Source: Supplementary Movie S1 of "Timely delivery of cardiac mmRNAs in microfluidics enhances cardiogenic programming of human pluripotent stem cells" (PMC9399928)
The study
The authors differentiate human pluripotent stem cells (H9 embryonic stem cells and iPSCs from BJ fibroblasts) towards cardiomyocytes inside microfluidic channels. They switch Wnt signalling on with CHIR99021 and, in some protocols, off with IWP4, with or without transfecting modified mRNAs for cardiac transcription factors (MESP1, GATA4, NKX2.5, MEF2C, TBX3, TBX5), given all together or in two stages between days 2 and 8.

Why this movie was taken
To look at live differentiated cells in the chip, alongside staining and gene expression at day 15. One greyscale panel, with no fluorescent marker mentioned; it looks like transmitted light. The cells fill the vertical central band, which matches a channel (1.5 mm wide, 200 µm high, PDMS on Matrigel-coated glass); the areas outside are device material. The cell line, exact protocol, day and frame interval are not stated for the movie. The file has 90 frames; no clock is printed. Scale bar 250 µm.

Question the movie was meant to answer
What functional behaviour, if any, do the cells in the channel show, where in the channel, and with what timing?

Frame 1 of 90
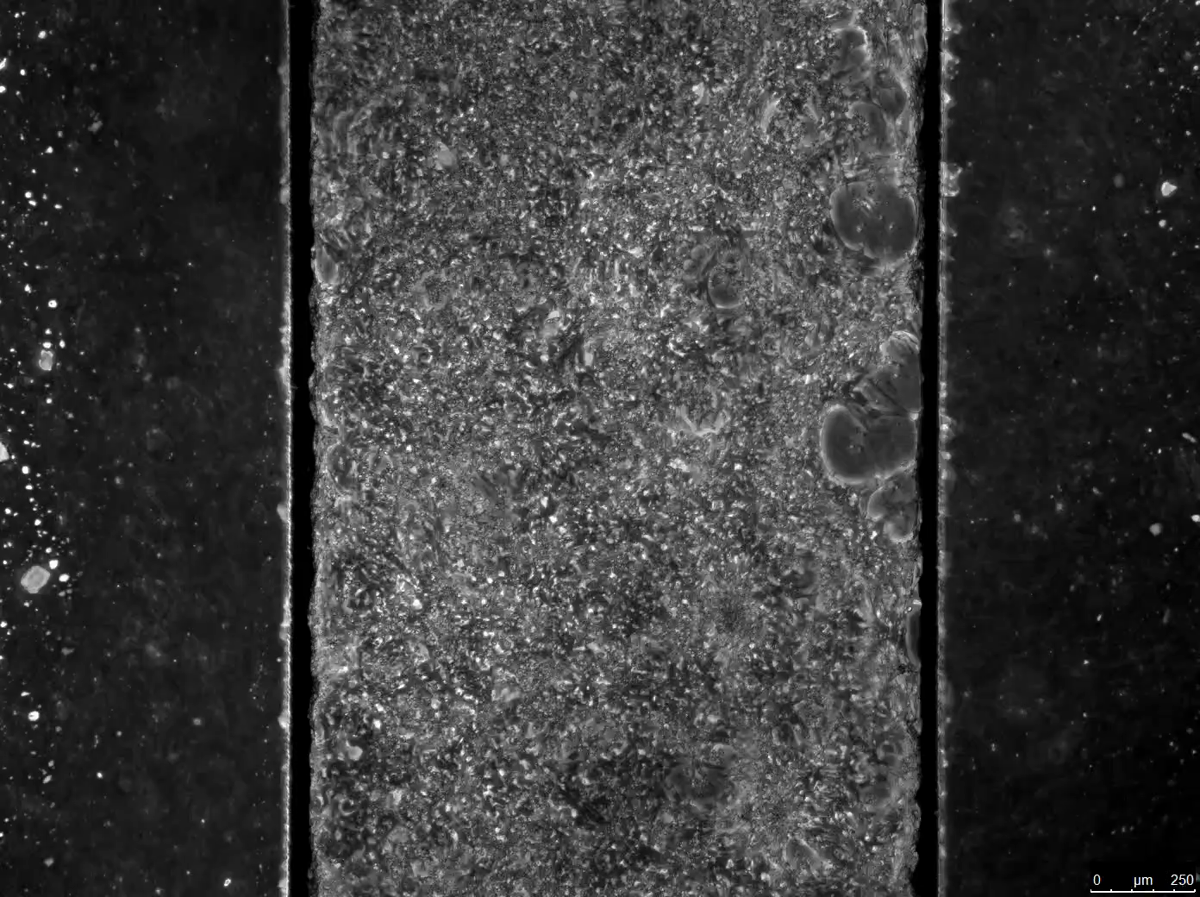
The cells have grown into a confluent, probably multilayered sheet that spans the channel from wall to wall, the dense state in which differentiating cardiomyocytes can couple mechanically and electrically. CHIR99021 activates Wnt signalling and pushes pluripotent cells towards mesoderm; later Wnt inhibition with IWP4, or mRNAs for cardiac transcription factors, should steer that mesoderm to a cardiac fate. If this succeeds, known physiology predicts spontaneous beating: pacemaker-like cells depolarise, gap junctions pass the action potential on, calcium enters and triggers further release from internal stores, and sarcomeres shorten. The movie tests whether that happens here, and whether it is local or shared across the channel.

The contrast comes from cell edges and thickness, so it shows tissue structure but not cell identity. The sheet is tightly packed and uneven, with swirled cell groups and many small bright bodies that are probably rounded or dying cells and debris on top. Along one wall, smooth, thin-rimmed vesicles up to roughly 200 µm across bulge from the layer. They are probably fluid-filled cysts lined by non-muscle cells, suggesting a mixed population, although trapped bubbles are not fully excluded. A single frame cannot show contraction; rhythmic, recoiling displacement of the sheet would.

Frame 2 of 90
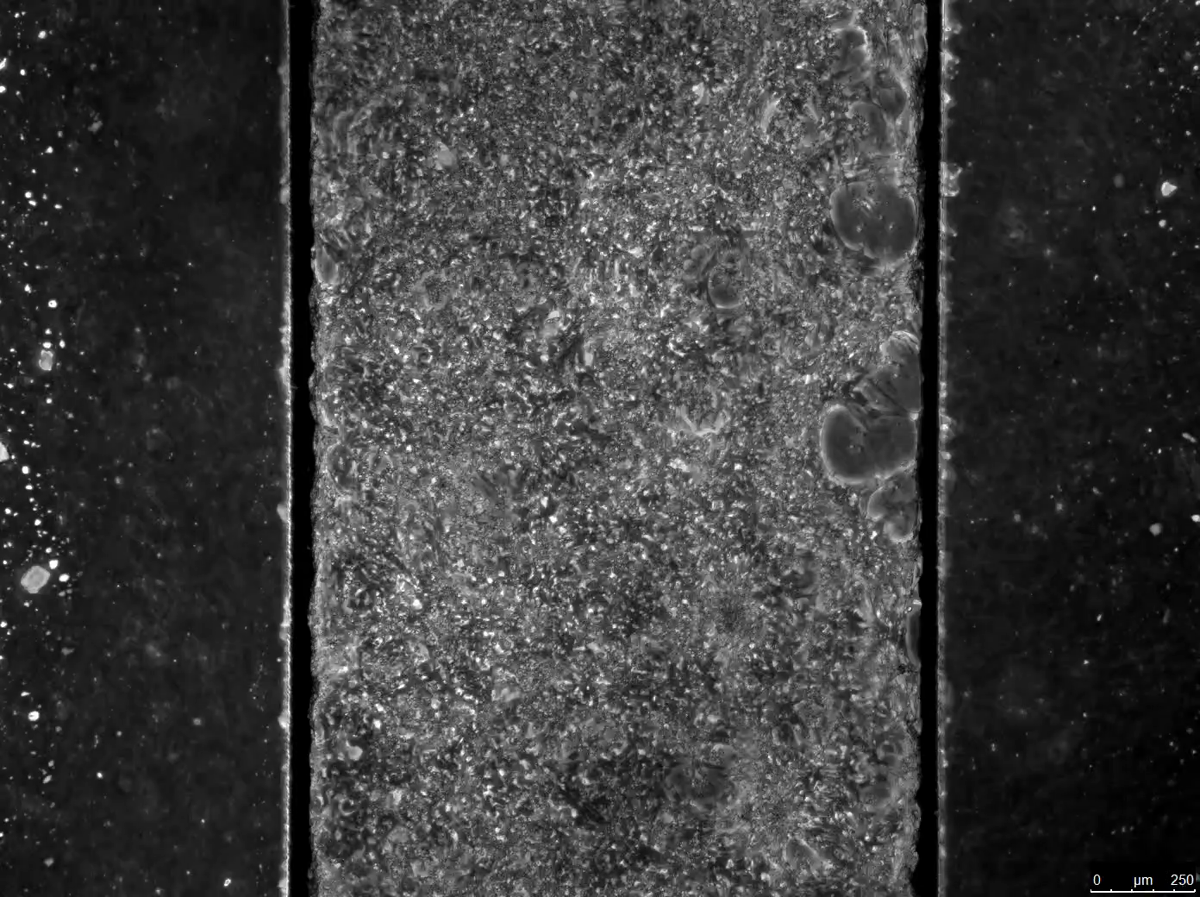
The cell sheet is mechanically quiet over this single step. Cell groups, bright rounded bodies and the layer's edge against the channel wall keep the same positions relative to one another, and the vesicles along the opposite wall keep their outlines. No patch of tissue shortens or pulls on its neighbours by an amount that can be resolved here.

This does not show that the tissue cannot contract. If cardiomyocytes are present, they could be in the resting phase between beats, when calcium has been pumped back into the stores and sarcomeres are relaxed. Equally, the sheet may be non-contractile here, or its movement may be too small to see. Because the frame interval is unknown, the length of this pause cannot be given in seconds, but these two matching frames provide a provisional baseline position against which any later pull and recoil can be judged.

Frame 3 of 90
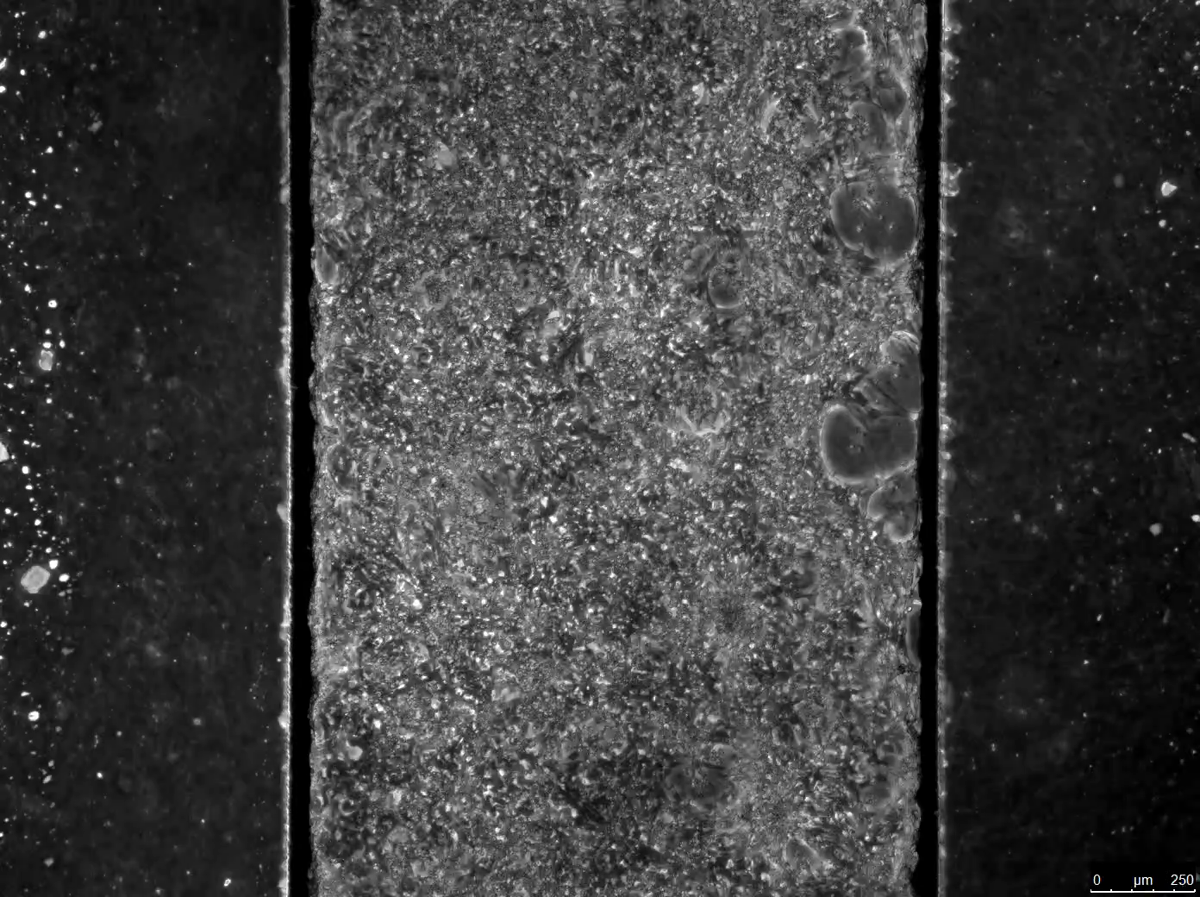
The sheet stays mechanically quiet for a second step. In the central tissue, cell groups, bright rounded bodies and the small cyst-like structure keep their spacing, and the cysts along the wall keep their outlines. No region shortens, drags its neighbours or recoils.

Three matching frames show only that the tissue is holding one shape. They do not say which shape: it could be relaxed between beats, held in a contraction, or unable to contract. In relaxed cardiomyocytes generally, SERCA and the sodium–calcium exchanger keep cytosolic calcium low, so troponin–tropomyosin blocks myosin from actin, while pacemaker-like cells drift slowly towards threshold; in a held contraction calcium stays high and cross-bridges keep cycling. Without a calcium or voltage reporter, the two look alike until the tissue moves.

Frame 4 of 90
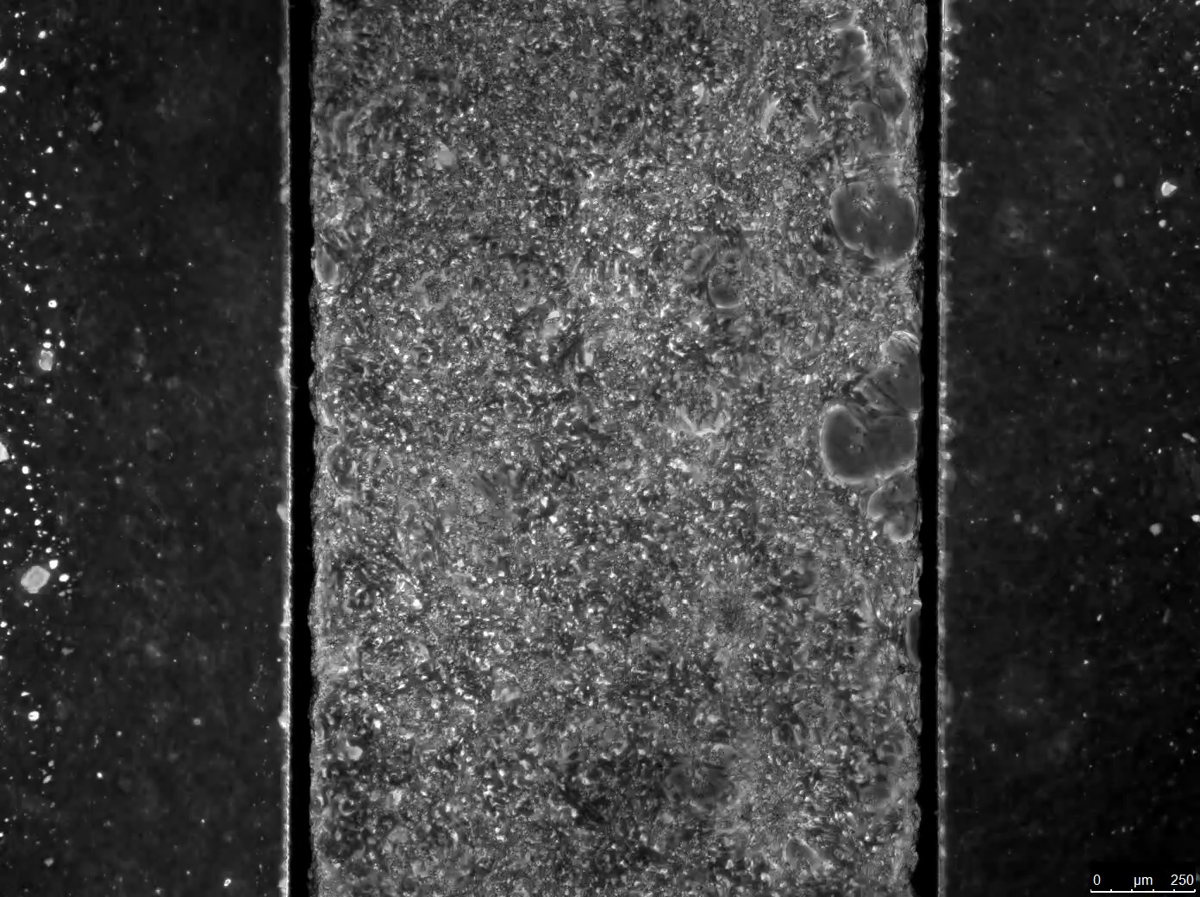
The sheet holds its shape for a third step, with no new contraction or recoil that can be resolved. The curved bright fold in mid-channel, the small cyst above it and the rounded bodies around them keep their spacing, and the large cysts along the wall keep their outlines. The cysts add a little information: a thin-walled, fluid-filled sac attached to the sheet should be tugged or released whenever the neighbouring tissue changes its tension, so their steady rims mean that the pull on them is not changing at this moment.

The quiet phase therefore now covers four frames. It fits cardiomyocytes between beats, a contraction held steady, or tissue that does not beat. A weak twitch could also be hidden, because dense neighbouring cells and the Matrigel-coated glass probably resist shortening.

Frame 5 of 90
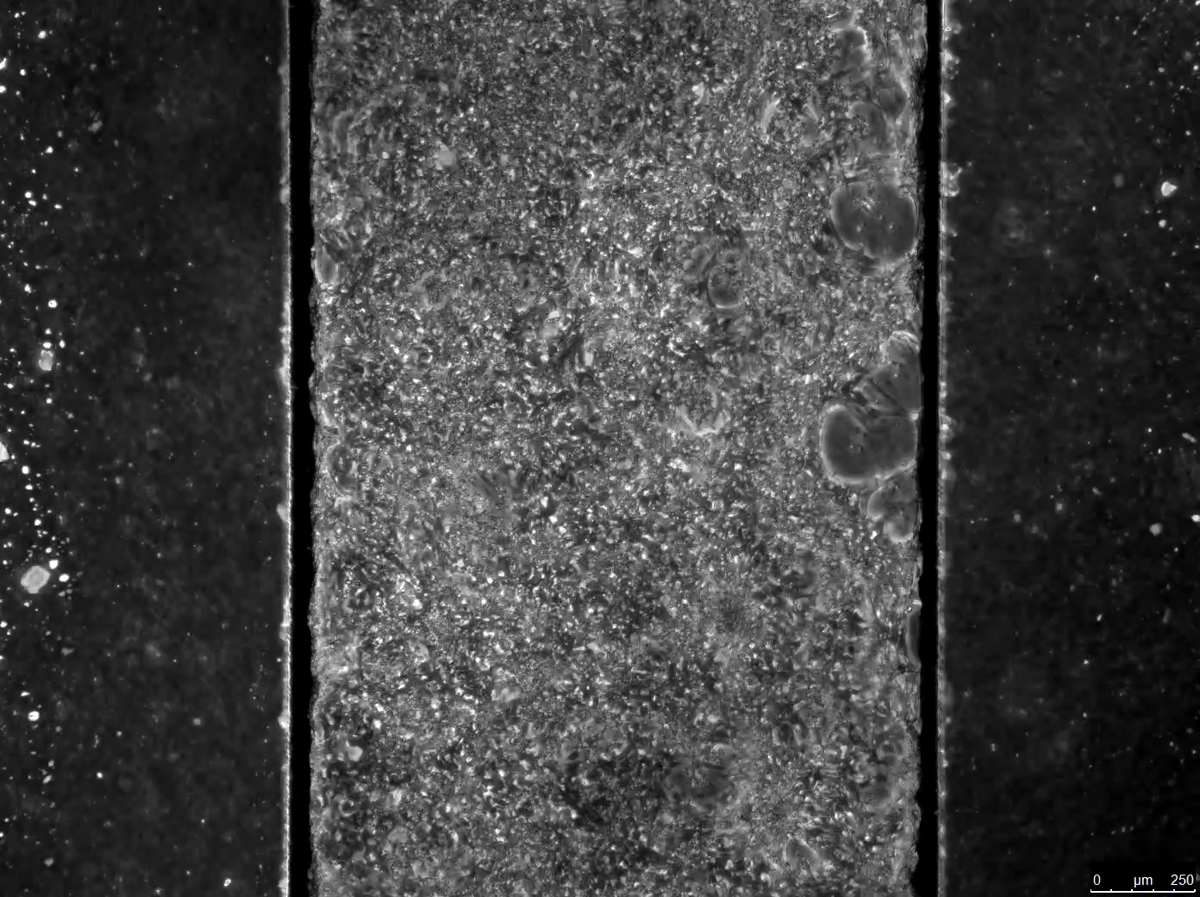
The sheet probably begins to move at this step, but only at the cyst-free end of the channel. There the fine pattern between cells shifts by about 1 µm, while the mid-channel fold, the ring-shaped structures near the wall and both large cysts stay where they were. The device walls do not move, so this is tissue rather than the stage.

After four still frames, movement that starts at one end rather than everywhere fits an excitable tissue activated from one side, with the source outside the field in that direction. In a cardiomyocyte sheet, such activity would pass from cell to cell through gap junctions and reach the rest of the channel later. One small local shift cannot yet show that, nor whether cells here are starting to shorten or letting go.

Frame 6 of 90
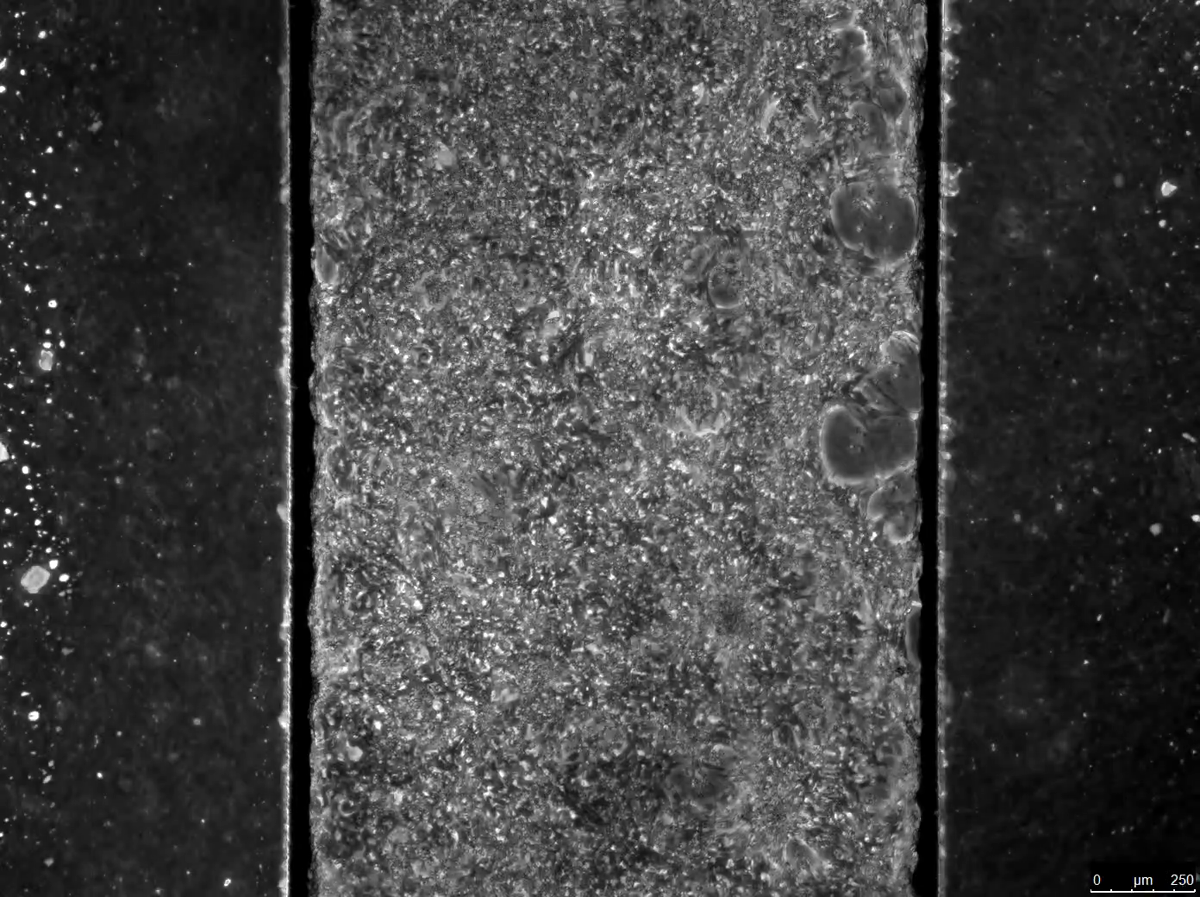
The movement that began at the cyst-free end now sweeps into the middle of the channel. Across the full width of the sheet, the cells there shift together by about 3–4 µm lengthwise, back towards the cyst-free end, while the tissue beside the upper cyst has not yet moved and the device walls stay fixed. This is a shared displacement with a moving front, which is hard to explain by flicker or focus change.

A front that advances through the sheet fits excitation passing between coupled cardiomyocytes, each patch changing its tension a moment after the one before. The direct mechanical cause is less certain: cells behind the front may be shortening and pulling tissue towards them, or releasing an earlier contraction. Both would move the sheet, and calcium is not seen.

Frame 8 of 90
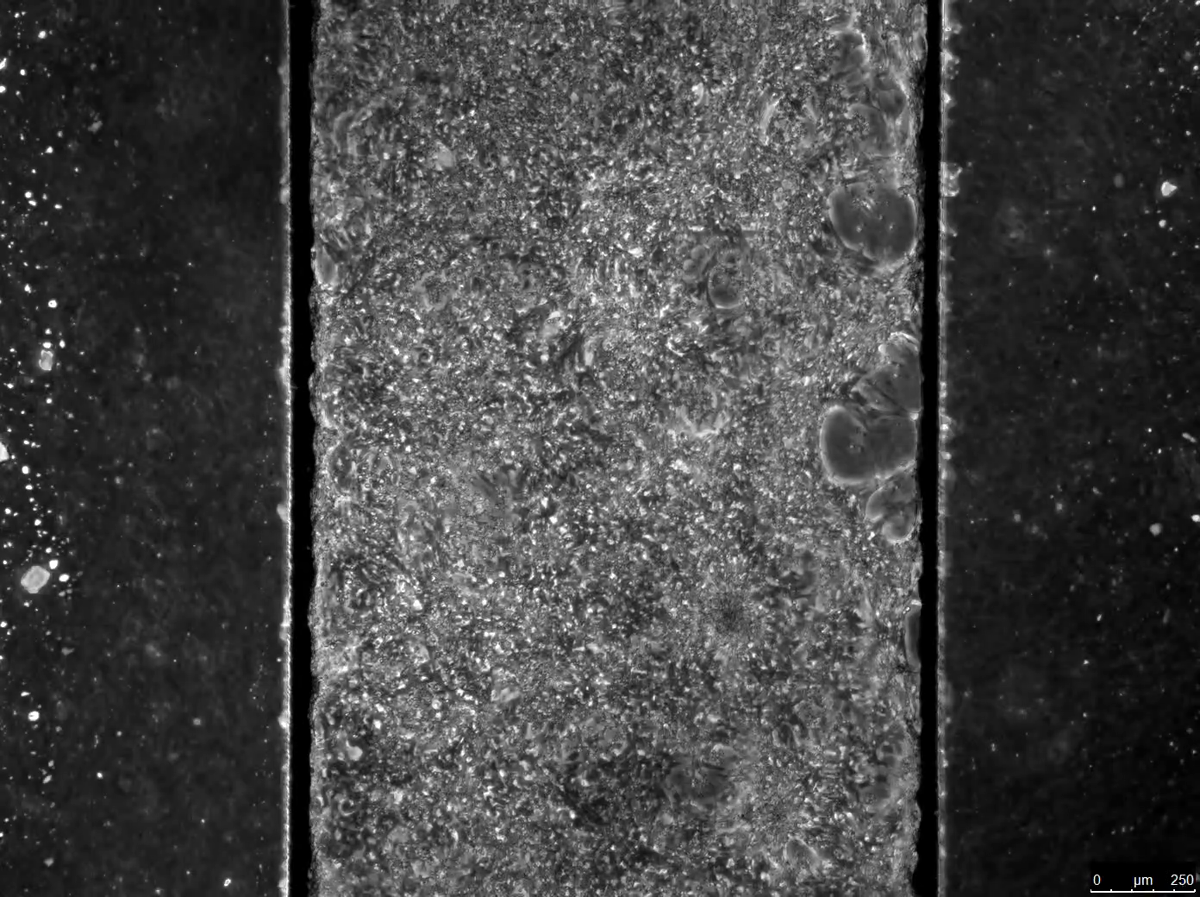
The mechanical wave now crosses the rest of the field, passing the lower cyst at frame 7 and reaching the tissue around and beyond the upper cyst by frame 8. Each stretch of sheet shifts by about 2–4 µm, again towards the cyst-free end, and then starts to settle while the next stretch moves. The lower cyst is tugged with it: at frame 7 its inner rim is drawn about 3 µm towards mid-channel and 4 µm along the channel, then returns. The upper cyst's rim shifts about 2 µm towards mid-channel one frame later. The channel walls stay fixed.

The whole field is crossed in about three frames, always in the same order. A single wave sweeping through a stable sheet fits cardiomyocytes activated one after another through electrical coupling; passive pulling alone should fade with distance from its source. The cysts are probably passive and simply report the tension in the tissue attached to them. Whether this wave is a contraction or the release of one still needs its counterpart.

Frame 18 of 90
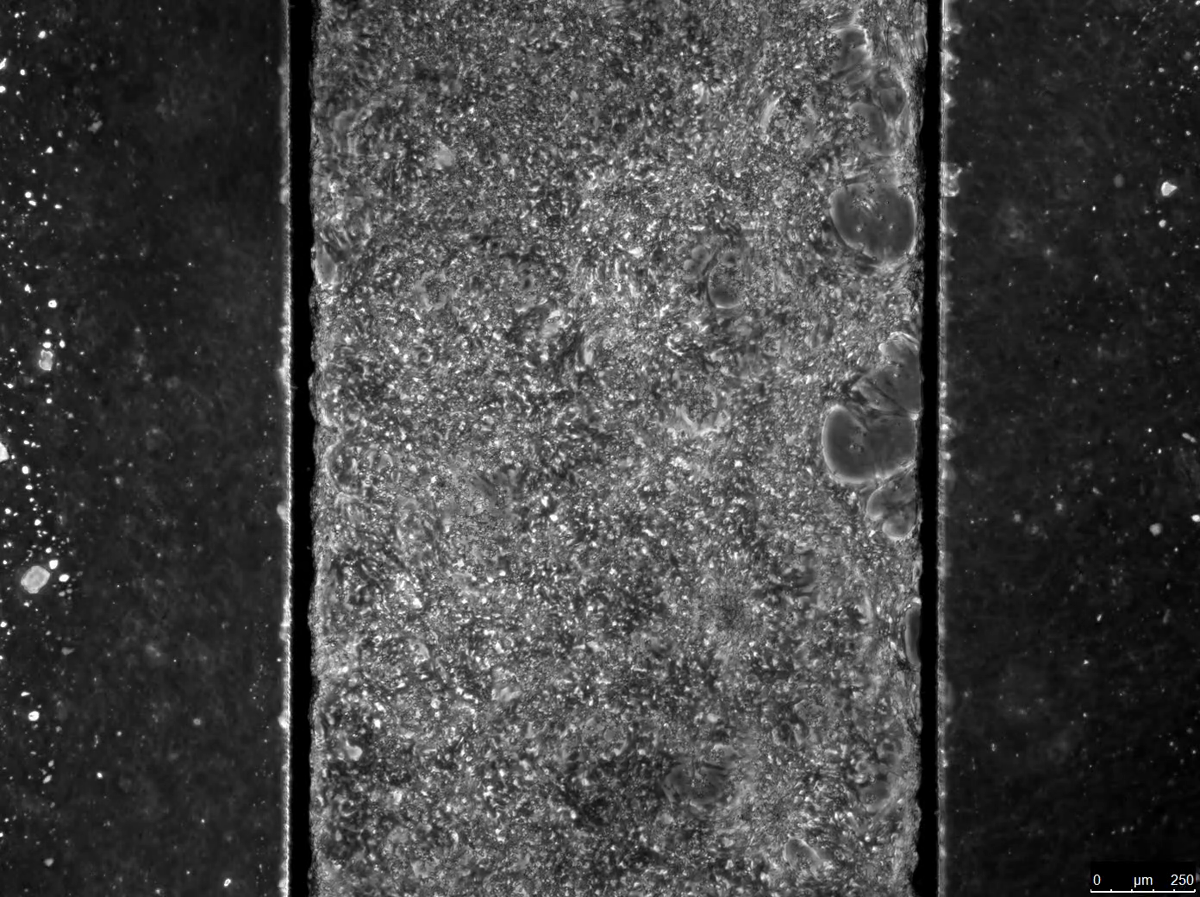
The tissue settles, pauses, and then a second wave starts from the same end. Movement dies away by about frame 10 and the sheet is nearly still to frame 13. The cyst-free end begins to shift again around frames 14–15, and by frame 18 the front has reached mid-channel and the lower cyst, displacing the sheet by about 5–6 µm. The tissue around the upper cyst has not yet moved.

This time the cells shift the other way, towards the upper-cyst end. The two waves are therefore probably opposite halves of a beat. A sudden wave after a quiet pause is most simply the start of a contraction, with calcium freeing actin for myosin in one patch after another; the earlier wave would then have been a release. That order is inferred from timing, because the frames show displacement but not tension. Starting twice from the same end suggests a stable pacemaker, or a stable entry route for excitation, beyond the field on that side.

